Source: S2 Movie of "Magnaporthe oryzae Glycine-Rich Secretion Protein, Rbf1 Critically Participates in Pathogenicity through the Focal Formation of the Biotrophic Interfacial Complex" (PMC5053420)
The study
The authors examine a secreted protein gene of the fungus, RBF1, asking when it is expressed, where its protein goes and what it does during infection of living rice cells. PWL2, which encodes a known effector protein delivered into rice cells, is used for comparison.

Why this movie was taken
It is the PWL2 counterpart of a similar movie made for RBF1. Inner epidermis of a rice leaf sheath was inoculated with M. oryzae carrying PWL2p::GFP, that is, GFP driven by the PWL2 promoter. Brightness reports expression from that promoter, not the location of the Pwl2 protein. The rice is not described as labelled. Single panel, greyscale GFP fluorescence, each frame a stacked confocal z-series. 53 images at 30-min intervals, starting 21 h after inoculation and covering 26 h (to about 47 h); no clock is visible in the first and last frames. Scale bar 20 µm.

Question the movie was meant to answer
Does PWL2 promoter activity change over time during infection, and if so, when and in which parts of the fungus?

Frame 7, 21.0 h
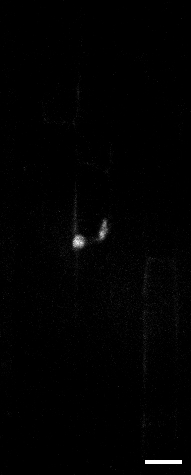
Magnaporthe oryzae is in the early hours of colonising a living rice epidermal cell. Normally a spore germinates on the sheath surface and forms a dome-shaped appressorium, whose turgor drives a narrow peg through the cell wall. The peg extends into a thin primary hypha, which becomes bulbous, branching invasive hyphae wrapped in plant-derived membrane. The rice cell stays alive at first, and the fungus secretes effectors such as Pwl2 to keep it accommodating. Here GFP made from the PWL2 promoter stays in the fungus, so brightness reports how strongly that cell has been expressing the gene, with a lag because GFP is slow to mature and be lost.

The promoter switches on in a round body first. Over the six images before this one, about 3 h, GFP in this body, about 7 µm wide and set at a rice side wall, rises about sixfold from barely above the wall glow, while at first nothing else is lit. A faint thread then leads away from it, and a spot lights up about 12 µm off and lengthens into a club, now about 10 µm long. This order fits an appressorium that turns on PWL2 around penetration, followed by a young primary hypha inside the host; a spore or germ tube should not appear last. In other work this promoter is barely active in appressoria before penetration and strong after it (PMC8035637). The peg is too thin to time, so whether expression precedes entry is open. The unlabelled rice walls glow only weakly, probably by autofluorescence. If all 53 images are 30 min apart from 21 h, this one is nearer 24 h, and the labels run early until the end.

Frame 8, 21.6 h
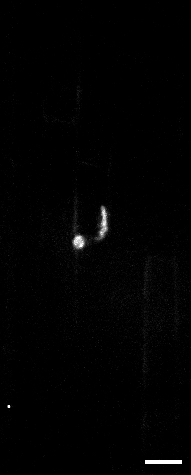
The fungus is growing inside, and the club is the part that grows. Its free end has advanced about 7 µm in half an hour, while the end joined to the round body has kept its place. This is tip growth: vesicles deliver new wall and membrane to the apex, so the hypha lengthens only there. It supports the reading of a young primary hypha and argues against a spore, which would not elongate this way. The hypha, now about 20 µm long, runs parallel to the rice side walls and is still slender and unbranched, so bulbous growth has not visibly begun.

GFP fills the new length, and the fungus's total signal rises about 70% while its lit area grows only about a third. GFP is therefore being made faster than growth dilutes it, and with the earlier rise in the round body this points to a strongly active PWL2 promoter. GFP flows through the cytoplasm, however, so which compartment makes it is unclear.

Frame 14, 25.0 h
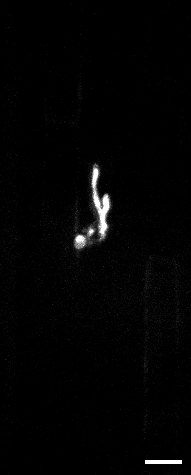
The fungus has switched from extending one primary hypha to branching, the first step toward filling the rice cell with invasive hyphae. The leading tip advanced about 8 µm in the first half hour and 4-5 µm in each of the next three, then almost stopped by 24.4 h. The faint end wall of the rice cell lies close to the final tip position, so contact may have stalled it. A side bud emerged behind the tip by 23.8 h and grew into a branch roughly 10 µm long, opening a second site of polarised secretion. Another small GFP-filled body appeared beside the round body at 23.3 h and persists; it may be a second outgrowth.

The hypha brightened while its volume increased, so GFP production from the PWL2 promoter is outpacing dilution; the brightest parts may be saturated, hiding further increase. The round body became patchy and dimmer after 22.7 h, probably through vacuole formation or cytoplasm moving into the hypha, though reduced expression there is possible.

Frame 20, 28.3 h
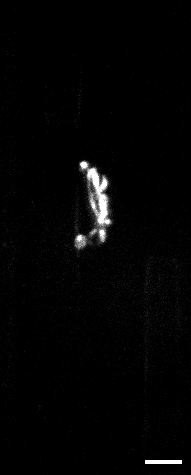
The fungus is probably changing from a filamentous primary hypha to bulbous, branching invasive growth. The side branch lengthens 3-5 µm per half hour until 26.7 h, then almost stops and thickens, bearing a side bud by 26.7 h; another bud appears nearer its base by 27.8 h. Growth is now shared among more sites and goes partly into girth. The original tip, stalled at the faint end wall of its rice cell, turns and slides along that wall to the corner with the side wall, then swells there by 26.7 h into a knob 4-5 µm wide. In other work invasive hyphae scan the wall in this way and swell at the tip before crossing (PMC11808454), but nothing has crossed here.

Older parts lose GFP: the round body dims and the original hypha becomes thin-edged and hollow-looking, probably vacuolated, while branches stay near saturation. Either cytoplasm is moving into the new growth or PWL2 expression favours it; this reporter cannot separate them. Total GFP rises by another third until 27.2 h, then begins to level off.

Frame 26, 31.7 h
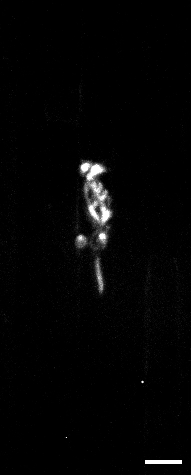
The colony now grows at two fronts while its middle empties of GFP-rich cytoplasm. The slender hypha appearing near its base at 30.6 h advances away from the older branches at about 7 µm, then 9 µm, per half hour, roughly matching the primary hypha's early pace. It probably arises from the basal segment and explores the other end of the same rice cell, but its faint junction and the lack of a depth marker leave its origin and host compartment unproven. Filamentous growth therefore persists, so the earlier switch to bulbous growth was at most local.

At the opposite front, a neighbouring branch tip reaches the knob, rounds up and, by 31.7 h, extends sideways along the end wall; nothing visibly crosses it.

The branches between now also turn patchy and hollow-looking, probably as vacuoles exclude GFP and cytoplasm moves toward tips. The knob region stays near saturation, but total GFP rises only about a tenth while the lit area grows about 30%. Production no longer outpaces dilution, which fits lower PWL2 promoter output than in the first hours, although bleaching could contribute.

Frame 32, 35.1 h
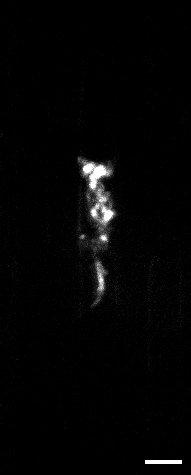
The colony is slowing its outward growth while its older parts keep losing GFP. The slender hypha almost stops after 31.7 h, thickens and brightens, then resumes from about 34 h at only 1-2 µm per half hour. Its narrow tip now curves toward the side wall, and a small bulge on its flank may be a new bud. This weakens the idea of sustained filamentous exploration and suggests growth is again going into girth and branching.

At the knob, the short hypha leading into it fills with GFP by 32.3 h and stays bright. A fine, dim point emerges on the wall side by 35.1 h, and the sideways branch gains a dim edge. These may be new tips, but neither shows growth established in another rice cell.

The round body, probably the spent appressorium, fades about threefold to a small spot. The central branches also dim slightly, while the hyphal junctions near them stay bright. Total GFP is nearly flat, as if synthesis only replaces what is lost. In other work PWL2 promoter activity falls while the fungus fills its first cell (PMC8035637); the same trend is possible here, but most GFP is kept, and the rice wall glow fades by about 40%, so bleaching or focus also lowers the signal.

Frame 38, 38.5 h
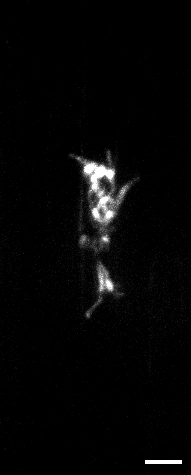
The colony has entered a new burst of filamentous growth, sending several thin hyphae outward at once, and at least three now reach past walls of the first rice cell. The fastest leaves the bright central junction by 36.8 h, advances about 7 µm per half hour until 38.0 h and then reaches about 13 µm beyond the side wall opposite the knob; its distal part swings outward and its tip curves. The fine point at the knob creeps outward 5-6 µm, to about 7 µm past its side wall. A third hypha grows from the sideways branch to about 10 µm beyond the end wall. Growth above or below these walls remains possible in a stacked view. In the lower hypha, the earlier bulge becomes a branch, brightens by 36.3 h and sends out a fine tip, while the original tip ends in a small swelling near the side wall. In other work hyphae turn filamentous when the invaded cell's vacuole ruptures and then cross, the first crossings coming from hyphae packed against the wall (PMC8248803); nothing here reports the host's state.

Every new hypha carries GFP but is dimmer than its parent, as thinness alone would predict. Total GFP nevertheless climbs by about a third after hours of little change, in step with the growing area, so PWL2 expression has probably risen again. The round body regains slight signal.

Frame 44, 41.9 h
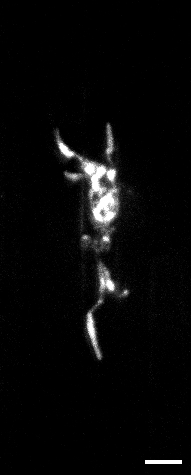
The fungus is probably establishing itself in new rice cells, and GFP from the PWL2 promoter rises where it does so. Two hyphal tips near the knob and the lower tip barely advance until about 40.2-40.8 h and swell, then all take off. The lower one accelerates to about 9 µm per half hour. Beyond a thin neck, the hypha past the faint side wall becomes a thick segment near saturation, and the lower one repeats this pattern. In other work, *M. oryzae* swells, crosses rice walls through a severe constriction, then widens (PMC11808454). A further short hypha appears past the same side wall by 41.3-41.9 h.

These segments outshine their necks while expanding, and the old colony's own GFP rises by about a fifth, so cytoplasm drained from it cannot be their only source. Renewed PWL2 expression is the likely cause, as reported for hyphae entering neighbouring cells (PMC8035637), although where it begins is unclear. Crossing remains unproven for the lower hypha, which stays between the same side walls and has no visible end wall at its neck.

The formerly fastest hypha swings back and fades to haze. The haze beyond that side wall then strengthens, so it probably left the imaged depth rather than collapsed; whether it lies in the neighbouring cell or outside it is open.

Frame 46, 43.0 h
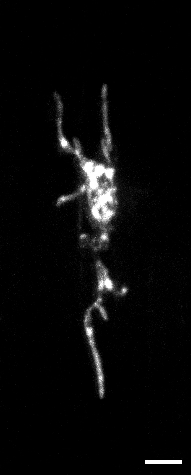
The fungus is now racing along the long axis of the rice tissue and adding branches near the places where it probably crossed into new cells. Three long hyphae, two beyond the knob region and the lower one, each advance about 9-12 µm per half hour, the fastest growth so far. In other work, hyphae entering a second rice cell are first thin and filamentous, so this pace fits recent invasion. The hypha past the side wall runs over that cell's own faint end wall without slowing, so either it crosses easily or it passes above or below. Short branches sprout from two necks, and probably near the base of the hypha past the end wall; a wall-bound peg could not branch, so most of each neck is free hypha. The side hypha lengthens, then swings with little extension, leaving its host compartment uncertain.

The near-saturated segments shrink or dim as their tips extend, probably because GFP-rich cytoplasm streams forward and is diluted. GFP is spread rather than lost: the hypha past the side wall keeps its total, the lower hypha gains nearly half again, and the old colony gives up none. Synthesis therefore continues, which supports renewed PWL2 expression without showing which compartment makes the GFP.

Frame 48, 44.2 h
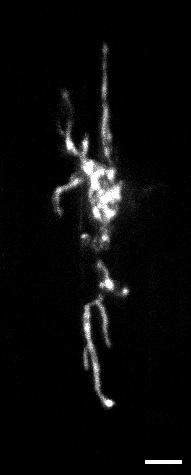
The invading hyphae are diverging: one keeps racing, one stalls, and one has probably reached another rice wall. The longest, beyond the end wall at the knob region, still advances 10-12 µm per half hour. The lower hypha turns aside, slows to about 7 µm, then stops and rounds up by 44.2 h into a tip about 5 µm wide. In other work, hyphae swell like this before squeezing through a wall (PMC11808454), but no wall or crossing is visible here. Behind it, a branch extends 7-8 µm per half hour, and a spur present at 43.6 h grows to about 12 µm. The hypha past the side wall stalls and its distal part fades while a side branch emerges, so growth is being redirected.

The side hypha bends along the tissue axis just short of the neighbouring cell's far wall, perhaps guided by it. Beyond the opposite side wall the haze doubles and gains a thin streak, so the hypha lost from focus is probably still growing.

The swollen tip nears saturation while its parent hypha does not. Stopped growth, greater thickness and arriving cytoplasm could concentrate GFP there, so local PWL2 promoter activation is possible but unproven.

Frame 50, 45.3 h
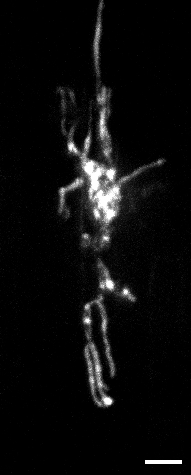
The fungus is in its fastest, most branched phase, and several hyphae seem to be meeting rice walls. The longest tip advances about 14 µm in the first half hour, then leaves the field, so its pace is lost. A new hypha shoots sideways from the old colony at 13-15 µm per half hour, with no visible pause or constriction, so whether it has entered a neighbouring rice cell is unproven.

The lower spur follows its parent and turns at the same place, toward the stationary swollen tip; this strengthens the idea of an end wall there, though nothing emerges beyond it. Near the knob, a branch of the stalled hypha catches up and stops at the same level, suggesting another barrier. The swelling beside the lower hypha's base, dormant until 44.7 h, sends out a tip about 7 µm long.

All new hyphae carry GFP but are dimmer than the still-saturated colony, as expected for thin cells filling by cytoplasmic flow. The arrested tip stays saturated for an hour, compatible with PWL2 activation before crossing or with simple accumulation.

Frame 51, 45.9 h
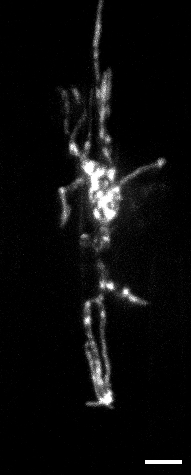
The fungus is piling up against what is probably the end wall of a rice cell, and a second hypha has met an obstacle. The branch from the lower hypha's neck advances about 10-12 µm and joins the two earlier hyphae at the arrested tip. From this cluster a thin hypha spreads about 9 µm sideways, with a short stub opposite. Three hyphae ending at one level, then growth along it, strongly favour a barrier; no passage through it is visible.

The sideways hypha from the old colony stops abruptly and rounds into a brighter tip, as hyphae do before crossing a wall. Elsewhere growth continues: a companion of the longest hypha advances about 10 µm, and the branch at the lower hypha's base about 8 µm.

Dark, ring-bounded spaces persist in the old colony as they have for hours, probably vacuoles excluding GFP or gaps between hyphae. The arrested cluster remains saturated, but stacked overlapping hyphae now add to its signal, so it is weaker evidence for PWL2 activation there.

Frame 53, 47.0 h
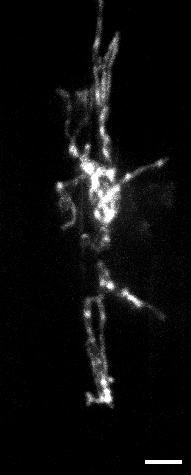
The fungus is testing rice walls with some tips while extending freely with others. The sideways hypha from the old colony, arrested at 45.9 h, grows a fine point 3-4 µm beyond its swelling, which shrinks. Swelling followed by a narrow extension fits a wall crossing, but no wall is visible there.

At the lower barrier nothing emerges beyond. The hypha spreading along it forks at its end, and a small bud appears just behind the cluster. Beyond the knob, two stalled tips also bend sideways at one level, supporting a second barrier. Two companions of the longest hypha, now resolved separately, reach past that level at 9-11 µm per half hour, probably in another rice cell. The lower side branch extends about 9 µm, passing the line of a faint rice side wall without a pause, then only about 5 µm, as GFP fills its older part. Beyond the first cell's side wall the haze keeps spreading, so growth also continues out of focus.

GFP persists in every hypha, the old colony stays near saturation, and total GFP still edges up. This favours sustained PWL2 expression through 47 h; saturation, GFP's persistence and cytoplasmic flow could still hide brief changes at crossings.

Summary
*Magnaporthe oryzae* grows by delivering wall and membrane to hyphal tips, while GFP made from the PWL2 promoter spreads through its cytoplasm. In the images before 21.0 h a round body, probably the appressorium, lit up first; a thread and then a young primary hypha followed. The hypha reached the rice cell's end wall, almost stopped by 24.4 h, and branched, while its tip slid along the wall into a corner and swelled. By 28.3 h it had become a compact cluster, probably of invasive hyphae, within what appears to be one rice cell. A slender hypha left its base from 30.6 h, and growth then slowed. Thin hyphae emerged around 36-38 h, and by 38.5 h three reached past visible walls of the first cell. From 40.2-40.8 h several tips took off, later advancing about 9-14 µm per half hour, probably through neighbouring cells. Some tips then stopped and swelled (44.2 h), and by 47.0 h hyphae were clustered or spreading along probable walls while others kept extending. The early round body lost most of its GFP, whereas the main colony stayed bright. Times are label times; if the 53 images are 30 min apart from 21 h, early labels run up to 3 h early.

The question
Yes, in outline: expression changes but never visibly shuts down. Total GFP climbs steeply from the round body through early branching, over thirtyfold by 27.2 h. It is then nearly flat until 35.7 h while saturation declines, so the levelling is not clipping, although bleaching may add to it. It rises again about threefold by 47.0 h, starting as hyphae reach past walls and continuing through the take-off. Bright sites appear at the knob, in segments past probable walls (41.9 h) and at the arrested tip (44.2 h). Because the old colony also brightens or holds while new hyphae fill, flow from it cannot explain the second rise. In the matching RBF1 movie, colony GFP falls by about three quarters between 29 and 34 h and returns sharply after 36 h, so this kind of reporter can show a switch-off; the PWL2 reporter keeps its GFP. A destabilised PWL2 reporter in other work was high after penetration, low at 33 h and high again in neighbouring cells (PMC8035637), so a dip partly hidden by persistent GFP is likely. Which hyphae drive the second rise is not settled.

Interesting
1. Tips stop, swell, and sometimes send out a fine extension (the knob, 28.3-38.5 h; the sideways hypha, 45.9-47.0 h). The swelling may be a wall-crossing structure, as described elsewhere (PMC11808454). Moderately sure; crossing itself is unproven, since tips can pass above or below a wall. Label rice walls and plasma membrane, and use a destabilised PWL2 reporter with a constitutive second fluorophore.

2. Tips at opposite ends of the colony accelerate almost together at about 40-41 h, after total GFP has begun to rise again. A colony-wide cue, such as nutrient depletion or host-cell death, might release them; in other work hyphae turn filamentous and cross after the host vacuole ruptures (PMC8248803). One colony allows coincidence. Low confidence. Time many colonies against a rice viability marker.

3. Later hyphae follow earlier ones, and three converge at one level near the lower barrier by 45.9 h. The clustering is clear, its cause not. Rice walls may simply channel them, or they may seek a favourable crossing site; in other work this fungus crosses at plasmodesmata-rich pit fields (PMC12164592). Image hyphae with labelled pit fields and compare stopping points with random positions along the wall.

